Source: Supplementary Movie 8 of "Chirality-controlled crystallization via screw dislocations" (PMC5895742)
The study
The authors use fd filamentous viruses, stiff chiral rods about 1 µm long and 7 nm wide, as model particles for crystallization. A non-adsorbing polymer (PEG 8000) in the buffer makes the rods attract each other side by side, so they form hexagonal platelets one rod length thick. The authors study how these platelets grow and what sets their shape and handedness. There are no living cells in the sample.

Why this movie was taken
It follows single rods at a platelet in real time. A platelet of the helical type is viewed from the side. Differential interference contrast (grey) shows the platelet; overlaid fluorescence (red) shows the small fraction of dye-labelled viruses, the rest being unlabelled. In such samples labelled rods may be free in the liquid, in the platelet, or in the long bundle that protrudes through its centre; the frames do not label which is which. One panel, 130 frames; the printed clock runs from 0 to 3870 ms, about 30 ms per frame. Scale bar 1 µm. The virus strain is not stated for this movie.

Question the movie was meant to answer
How does an individual labelled virus behave over time in the liquid around a platelet and near the platelet itself?

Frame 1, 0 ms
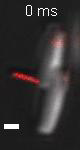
The system is a colloidal crystal assembling from fd viruses, with no cells and no metabolism: thermal motion moves the rods and depletion holds them together. PEG coils cannot enter a thin zone around each virus. When two rods lie side by side these zones overlap, the polymer gains free volume, and its osmotic pressure pushes the rods together. Parallel, full-length contact is favoured most, so rods should join mainly at the platelet rim, aligned with their neighbours.

Here the platelet is already well formed and seen edge-on, about 7 µm across and roughly 1 µm thick, as expected for a single layer of rods standing across the slab. Its two halves are offset and tilted about the centre, in keeping with the helical type. A strongly labelled, straight structure nearly 2 µm long projects from that centre. It is too long for one virus, so it is probably the central bundle containing labelled rods.

Fainter, diffuse label lies near one end of the platelet. It could be a free virus blurred by Brownian motion during the exposure, or a rod at or in the rim; one frame cannot tell. The movie will test whether such a virus wanders, aligns, binds or leaves.

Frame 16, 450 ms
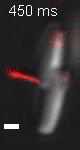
A free labelled virus has probably diffused in and met the outer tip of the central bundle. For the first 300 ms the bundle keeps its length and angle. At 330 ms part of a separate labelled body is already visible in the liquid, nearly 1 µm beyond the tip, and at 390 ms it touches or overlaps the tip. At 420 ms it extends the bundle outward with a slight kink, and by 450 ms it has merged into a broader, brighter outer end. That distance in about 60 ms is plausible for Brownian motion of a micrometre-long rod, so no directed pull is needed. Depletion acts only over nanometres, so it could hold the virus only once they touch, most strongly side by side. Whether it has bound or merely overlaps the tip in projection is still open.

The diffuse label near the platelet end stays put for all 450 ms, as does the fainter patch opposite the bundle. This weakens my earlier free-virus reading for the former: a free rod would probably have wandered off, so these are more likely held rods.

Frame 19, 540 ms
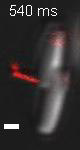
The arriving virus now seems to pivot at the tip of the bundle, turning by thermal motion rather than lying down along it. At 480 ms a fainter segment, up to about 0.8 µm long, extends the bundle outward almost in line. By 510 ms it points obliquely, and at 540 ms it stands roughly 70° off the bundle axis, its inner end still at the tip, while the bundle barely moves. The length and dimness suit a single labelled rod, so the extra length at 450 ms was probably this virus, not bundle growth.

fd is too stiff to fold so sharply, so the corner is more likely a junction between rod and bundle. A small contact near one end gives little depletion overlap: perhaps enough to hold the virus briefly, too little to fix its angle. Its persistence at the tip makes chance overlap less likely, though a free rod tumbling close by is still possible. The platelet's own labelled patches remain in place.

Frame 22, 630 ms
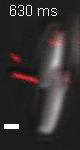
The labelled virus comes away from the bundle tip and returns to the liquid, so this encounter ends without attachment. At 570 ms only a short, faint part of it shows beside the tip, perhaps because it has tilted out of the focal plane. By 600 ms it is barely in contact, still steeply angled, and at 630 ms it lies clear of the bundle, about 1 µm from the tip and turned much closer to the bundle's direction. Turning and drifting this far within tens of milliseconds fits Brownian motion of a free rod.

The bundle remains straight and about 2 µm long, so it has gained no lasting length. Any contact lasted roughly 200 ms at most, from 390 ms, and probably involved too little side-by-side overlap for depletion to outweigh thermal motion. This weakens my pivoting interpretation: the virus may have been tumbling past the tip unbound. The platelet's labelled patches stay put, as held rods should.

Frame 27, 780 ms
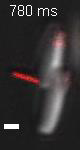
The free virus wanders beside the bundle and then diffuses out of the focal plane, without touching bundle or platelet again. It drifts about 0.6 µm toward the platelet by 690 ms, then steps back by 720 ms, staying roughly 1 µm from the bundle. This back-and-forth fits Brownian motion with no long-range pull, as expected if depletion acts only over nanometres.

Over the same time its short oblique image becomes a compact blob, then spreads and dims until it is gone at 780 ms. Bleaching alone would dim the virus without broadening it, so it has most likely moved along the viewing axis; a few tenths of a micrometre to a micrometre in 100 ms is plausible for a free fd rod. Some early shortening may also be tilt toward end-on.

The bundle keeps its length and angle, so the earlier encounter left no detectable labelled addition. The patch at the platelet end looks narrower from 690 ms, but whether a rod shifted there is unclear.

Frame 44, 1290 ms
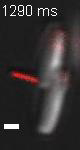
The free virus does not return within this half second, and no labelled rod visibly joins the bundle, which keeps its length and angle. Labelled viruses are a small fraction, so unlabelled rods could still come and go unseen.

The label at the platelet end is less settled than I suggested. Its total signal rises by about half at 990–1020 ms, briefly, and then falls back. From 1080 ms the label is spread along the platelet's length and its peak is about a third lower than at the start, yet its total signal is no lower. Spreading without loss is what a labelled rod shifting in depth or tilting would produce, and it argues against bleaching or departure. A rod firmly packed in the crystal should not change this way, so at least one labelled virus there is probably loosely held, or moving just in front of or behind the platelet. The brief brightening could be that rod coming into better focus, or another labelled rod passing.

The fainter patch opposite the bundle persists, in keeping with rods held near the centre.

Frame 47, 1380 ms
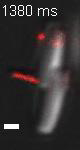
A free labelled virus comes into focus in the liquid on the bundle's side of the platelet, probably by diffusing along the viewing axis. It is barely visible at 1320 ms, clearer at 1350 ms and bright by 1380 ms, about 1 µm from the centre of the slab near its labelled end. Meanwhile it shifts roughly 0.4 µm away from the platelet and then back about as far, so it shows Brownian wandering, not steady approach. At 1380 ms its image is compact, about half a micrometre across, much shorter than a rod lying in the image plane, so the virus is probably pointing largely along the viewing axis.

The label at the platelet end remains and is tighter and brighter again at 1380 ms. Its earlier dimming was therefore not lasting, which argues against bleaching or complete departure. The new virus could be the one lost at 780 ms, another from the liquid, or one released from the platelet; the label cannot distinguish these. The bundle does not visibly change.

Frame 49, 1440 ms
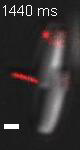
The free labelled virus drifts toward the platelet and by 1440 ms is close to the flat face of its labelled end. It covers about 0.35 µm in two steps with a similar heading. That is well within Brownian motion for a free fd rod over 60 ms, so the approach needs no pull; two steps cannot show a directional bias.

Its brightest part stays compact, so the virus is probably still pointing largely along the viewing axis. Rods in the slab should lie across its thickness, roughly at right angles to that, and this face exposes mainly their ends. Such an encounter offers little side-by-side overlap, so capture is unlikely unless the virus turns and reaches the rim.

Faint label now spans the gap to the platelet. It could be the virus tilting, or the loosely held rod reaching outward, but colour compression blurs this region, so contact is unproven. The bundle shows no clear change.

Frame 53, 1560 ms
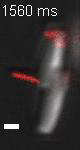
The free virus turns from nearly end-on into the image plane, and by 1560 ms it reaches the platelet near its labelled end, pointing roughly across the slab. After little movement to 1470 ms, it shows as a dimmer, oblique streak at 1500 ms, about 0.3 µm away along the platelet's length, then moves back in beside the face by 1530 ms. It lies more nearly along that face at 1530 ms, then crosswise 30 ms later. Turns of tens of degrees per frame fit Brownian rotation of an fd rod and suggest it was not firmly held.

Its new direction roughly matches that expected for the packed rods, so side-by-side depletion contact at the rim becomes possible. However, about half its length still projects beyond the face, so overlap would be partial, and it may only be passing in front or behind. The platelet's own label persists as a separate patch until the two merge in projection. The bundle is unchanged.

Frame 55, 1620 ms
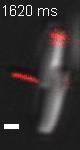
The free virus slides inward along roughly its own length until it lies across the platelet's end, nearly in register with the rods of the layer. Its outer end moves in about 0.15 µm by 1590 ms and about 0.4 µm in all by 1620 ms, when its bright image spans the slab with little projecting from the outer face. This is the alignment and overlap expected for capture at the rim: once side by side with a packed rod, each bit of sliding lengthens the shared depletion zone, so the polymer's osmotic pressure favours full register while still allowing axial slip.

A free fd rod could also diffuse this far along its axis in 60 ms, so the inward step alone does not prove a pull, and it may still be passing in front or behind. The stronger signal may reflect better focus or overlap with the platelet's own label, which remains just inward along the slab. Binding would require the virus to keep this position and angle. The bundle is unchanged.

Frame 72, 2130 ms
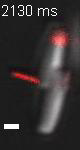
The virus now appears to be held at the platelet rim, probably by side-by-side depletion contact, and it shifts slightly along the platelet edge, sideways to its own length. For about half a second the label stays at the slab's end and mostly lies across it, the direction of the packed rods. In the liquid this virus moved about 0.3 µm every 30 ms, so a chance pass in front or behind is now unlikely. The total label signal also stays about three times what it was before the virus came, so the newcomer has not left its labelled neighbour alone.

From about 2000 ms the label's centre moves inward along the slab by nearly 0.1 µm and then stays there at 2130 ms. That is normal to the rods, so the virus may be settling among its neighbours, or creeping around the curved rim. Changes across the slab, the direction of sliding along neighbours, are no larger than the scatter the earlier label showed, so axial slip is not established. The bundle is unchanged.

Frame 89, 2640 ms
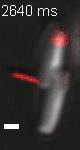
The virus at the platelet rim now looks more securely held, which is what depletion should do once a rod lies alongside packed neighbours over much of its length. For another half second the label stays at the slab's end. Its centre varies by only about 0.02 µm along the slab, so the inward shift has stopped. Across the slab it jumps by up to about 0.1–0.2 µm from frame to frame with no trend, which is compression scatter as much as motion. A free rod moved about 0.3 µm per frame, so confinement for about a second since 1620 ms argues strongly against a chance pass in front or behind.

The label spans roughly the slab's thickness, as expected for a rod near full register, where sliding either way would cost overlap. Its round outline hides the rod's angle, but its total signal stays about three times the level before the virus arrived, so an unseen departure is unlikely. The bundle does not change. The patch opposite it is about a third fainter from 2430 ms, which could be a change in focus as well as a change in its rods.

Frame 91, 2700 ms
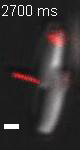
The virus at the platelet rim stays held at the same place along the edge. Over 60 ms the label's centre moves 0.2–0.3 µm toward the bundle's side of the slab, while its position along the slab changes by about 0.01 µm. A shift across the slab is the direction in which a rod would slide along its packed neighbours. If the rod is about 0.9–1 µm long, it would still keep most of its side-by-side overlap, so depletion could tolerate such a slip.

However, the fainter label at this end moved across the slab almost as much from frame to frame before the newcomer came, and a compression-block edge cuts the label here. A real axial slip is therefore possible but not established, and a small tilt would look similar. The total signal does not fall, so there is no sign of release. The bundle does not change.

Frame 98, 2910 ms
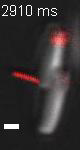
The virus at the platelet rim stays bound at one place on the edge. Through 2910 ms its label varies by only about 0.03 µm along the slab, and its total signal is steady at about three times the level before it arrived. Free rods in this liquid moved about ten times that far in a single frame. Contact over most of a rod's length is the arrangement in which depletion is strongest, because leaving sideways would give up the whole shared depletion zone at once.

Across the slab the label moves back from the bundle's side by about 0.1–0.2 µm, most of it by 2790 ms, and then wanders without trend. This could be axial sliding back toward register, which depletion would favour because overlap falls with displacement. It is no larger than the scatter of the earlier, fainter label, so it does not show a restoring pull. The bundle does not change, and the patch opposite it is no longer dim.

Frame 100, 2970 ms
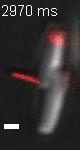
The virus at the platelet rim stays held, with no established movement in this short interval. Its position along the slab changes by no more than about 0.01 µm. Across the slab its label hardly moves by 2940 ms and then shifts about 0.15–0.2 µm toward the bundle's side by 2970 ms. The slab itself does not move appreciably.

A slip of this size would cost a micrometre-long rod only about a fifth of its side-by-side overlap, so depletion would permit it. A shift in a single frame is within the label's usual scatter in that direction, and block edges cut the label, so it is not evidence of sliding. Unchanged total signal means the virus is still there. The bundle keeps its length and angle, and the patch opposite it is within its usual range.

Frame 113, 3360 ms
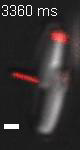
The virus at the platelet rim moves sideways along the edge while staying bound. From about 3240 to 3360 ms the label's centre shifts about 0.1 µm along the slab toward its extreme end, and signal on its inner side falls by about half. The shift is normal to the packed rods, and it is several times the label's usual scatter in that direction. The virus is probably changing its place among neighbouring sites or creeping around the curved rim, which depletion permits as long as side-by-side contact is kept.

The label is elongated across the slab in several frames from 3030 ms and clearly so at 3300–3360 ms, when it is also narrowest. It is about a rod length long with blur included and slopes roughly parallel to the bundle. That is the direction expected for the packed rods and supports contact over most of the virus's length. Its total signal is unchanged, so the virus has not left about 1.7 s after reaching the rim. The inner label drops below its level before the newcomer came, so the earlier labelled rod has probably moved or changed focus too. The bundle keeps its length and angle.

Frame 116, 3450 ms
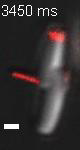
The virus at the platelet rim stays bound at its new place nearer the slab's extreme end. Along the slab its label holds to about 0.03 µm. Across the slab it alternates by about 0.1–0.15 µm, toward the bundle's side at 3390 and 3450 ms and back at 3420 ms, while the slab hardly moves. A compression-block edge cuts the label sharply at 3390 and 3450 ms, so this alternation cannot be counted as jitter of the rod along its neighbours.

The holding itself is clear. A free rod in this liquid moved about 0.3 µm in 30 ms, whereas this one keeps its place. The label still slopes across the slab like the packed rods, as side-by-side depletion contact requires, and its total signal has not fallen, so there is no sign of detachment.

The bundle and the patch opposite it show no lasting change.

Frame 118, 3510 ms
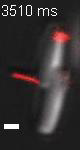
The virus at the platelet rim remains held near the slab's extreme end. Its label moves about 0.3 µm across the slab, away from the bundle's side, in two similar steps by 3480 and 3510 ms, while the slab hardly moves and the position along the edge stays within about 0.02 µm. The label keeps a crosswise slope and its full signal.

This is one of the largest crosswise swings so far and could be the rod sliding along its packed neighbours through register. Lost overlap costs about the same in either direction, so depletion would allow excursions both ways. However, the swing starts from a frame in which a block edge cuts the label, and its range is close to that shown by the earlier, fainter label before the newcomer came. Axial sliding is therefore a guess; tilting would look similar. The bundle does not measurably change.

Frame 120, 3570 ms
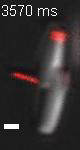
The virus at the platelet rim stays bound. Its label moves back across the slab by about 0.15–0.2 µm by 3540 ms and is roughly centred on the slab's thickness at 3570 ms. Its total signal is unchanged, so the swing away from the bundle was not the start of release.

A return toward register is what depletion would favour, because restored overlap frees volume for the polymer. But this step is within the label's crosswise scatter, and a compression-block edge clips the label at 3570 ms, so it does not demonstrate sliding. Along the edge the virus keeps the place it held at 3510 ms to within about 0.04 µm. The bundle does not measurably change.

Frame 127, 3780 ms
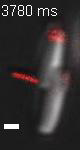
The virus at the platelet rim is still held, a little over 2 s after reaching it, but its position in depth may now be changing. At 3600 ms the label is elongated across the slab, sloping like the packed rods and reaching slightly toward the bundle's side. That reach does not grow, so no new slip is established. From 3720 ms the label is rounder, dimmer and more diffuse, yet stays within about 0.1–0.2 µm of the slab's end.

The bundle keeps most of its brightness, so general bleaching or a focus change is unlikely. The virus may have tilted, or shifted along the curved rim toward or away from the viewer. Such a shift could preserve side-by-side depletion contact while blurring the image. Release in depth would look similar at first, and compression graininess exaggerates the change. The dimming near 1290 ms reversed, so this one is not yet evidence of departure.

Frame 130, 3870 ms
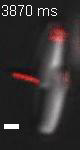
The virus at the platelet rim is still held when the movie ends, about 2.2 s after reaching it. Its label's place along the slab varies by less than about 0.1 µm, and at 3870 ms it is at least as strong as at 3780 ms. The dimming therefore did not progress, which makes release in depth less likely; a small tilt or movement along the rim remains possible. The total signal is still well over twice the level before the virus arrived, although the round, grainy outline does not resolve it from the earlier label.

Over the whole movie, a free rod wanders and turns within tens of milliseconds and leaves the bundle after a brief encounter, whereas a virus lying alongside the packed rods stays. While held, it shifts slowly along the platelet edge, sideways to its own length. That contrast fits depletion: greater side-by-side overlap resists detachment while still permitting small changes of place at the edge. One capture cannot give a binding lifetime, and later escape remains possible.

The bundle keeps its length and shows no lasting growth.

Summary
Thermal motion delivers the viruses, and depletion by PEG holds them only where they lie side by side. The platelet, already formed at 0 ms, is a layer about one rod thick with a central bundle nearly 2 µm long. A free labelled virus is visible near the bundle tip from 330 ms, meets or overlaps it from 390 ms, turns steeply by 540 ms, is clear of it at 630 ms and leaves focus by 780 ms. Such a brief contact, 200 ms at most, probably gave too little overlap to hold it.

Another free virus, or the same one returning, comes into focus at 1320–1380 ms, turns, and reaches the platelet end by 1560 ms. By 1620 ms it lies across the slab, nearly in register with the packed rods. The label there is then about three times stronger than before and stays so until about 3690 ms, so the newcomer has joined the rim. While held, it moves slowly along the platelet edge, sideways to its long axis: nearly 0.1 µm inward by 2130 ms, steady to about 3000 ms, then about 0.2 µm outward, most of it around 3240–3450 ms. It dims by about a fifth at 3690–3780 ms but is still present at 3870 ms. The platelet and bundle show no measurable growth.

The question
In the liquid, a labelled virus wanders, tumbles and changes focus within tens of milliseconds, moving about 0.3 µm per 30 ms frame without steady attraction (360–780 and 1320–1530 ms). Near the platelet it turns into line with the packed rods and moves into register (1560–1620 ms), after which it stays attached for 2.2 s. The frame at 2130 ms shows bright label at the rim, 3360 ms shows it lying across the slab nearer the extreme end, and 3870 ms shows it still there.

Capture of a single virus at the edge, followed by slow, restricted sideways movement, is the best reading. The virus may be adjusting its place in the lattice, but the individual sites are far too small to see. Sliding along its own axis is not established, because crosswise changes match the scatter of the earlier label. One event and a two-dimensional view leave the binding lifetime and exact path unproven.

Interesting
1. The held virus changes place along the edge over seconds (2000–2130 and 3240–3450 ms), with a mobility roughly a hundred times below that in the liquid. In the paper's Movie 1, brightly labelled rods in the platelet show only about 0.01 µm of scatter. An edge rod with fewer neighbours may therefore still search for a better site. Confidence is moderate, since movement around the curved rim and the second label contribute. Uncompressed three-dimensional tracking at several PEG concentrations could test it: stronger depletion should slow this movement.

2. When the label moves outward at about 3300 ms, signal at the earlier label's place falls below its level before the newcomer came. The earlier rod may have moved with the newcomer, gone out of focus or left. Confidence is low, because the two overlap. Labelling the two rods in different colours would tell.

3. Before the newcomer arrives, the label at the platelet end brightens briefly (990–1020 ms) and then spreads with no loss of total signal (1080–1290 ms). This suggests a loosely held rod shifting in depth, and edge rods may be generally mobile. Confidence is low, since a free rod behind the slab could look similar. Sparse two-colour labelling and dilution of free rods could measure mobility and exchange.

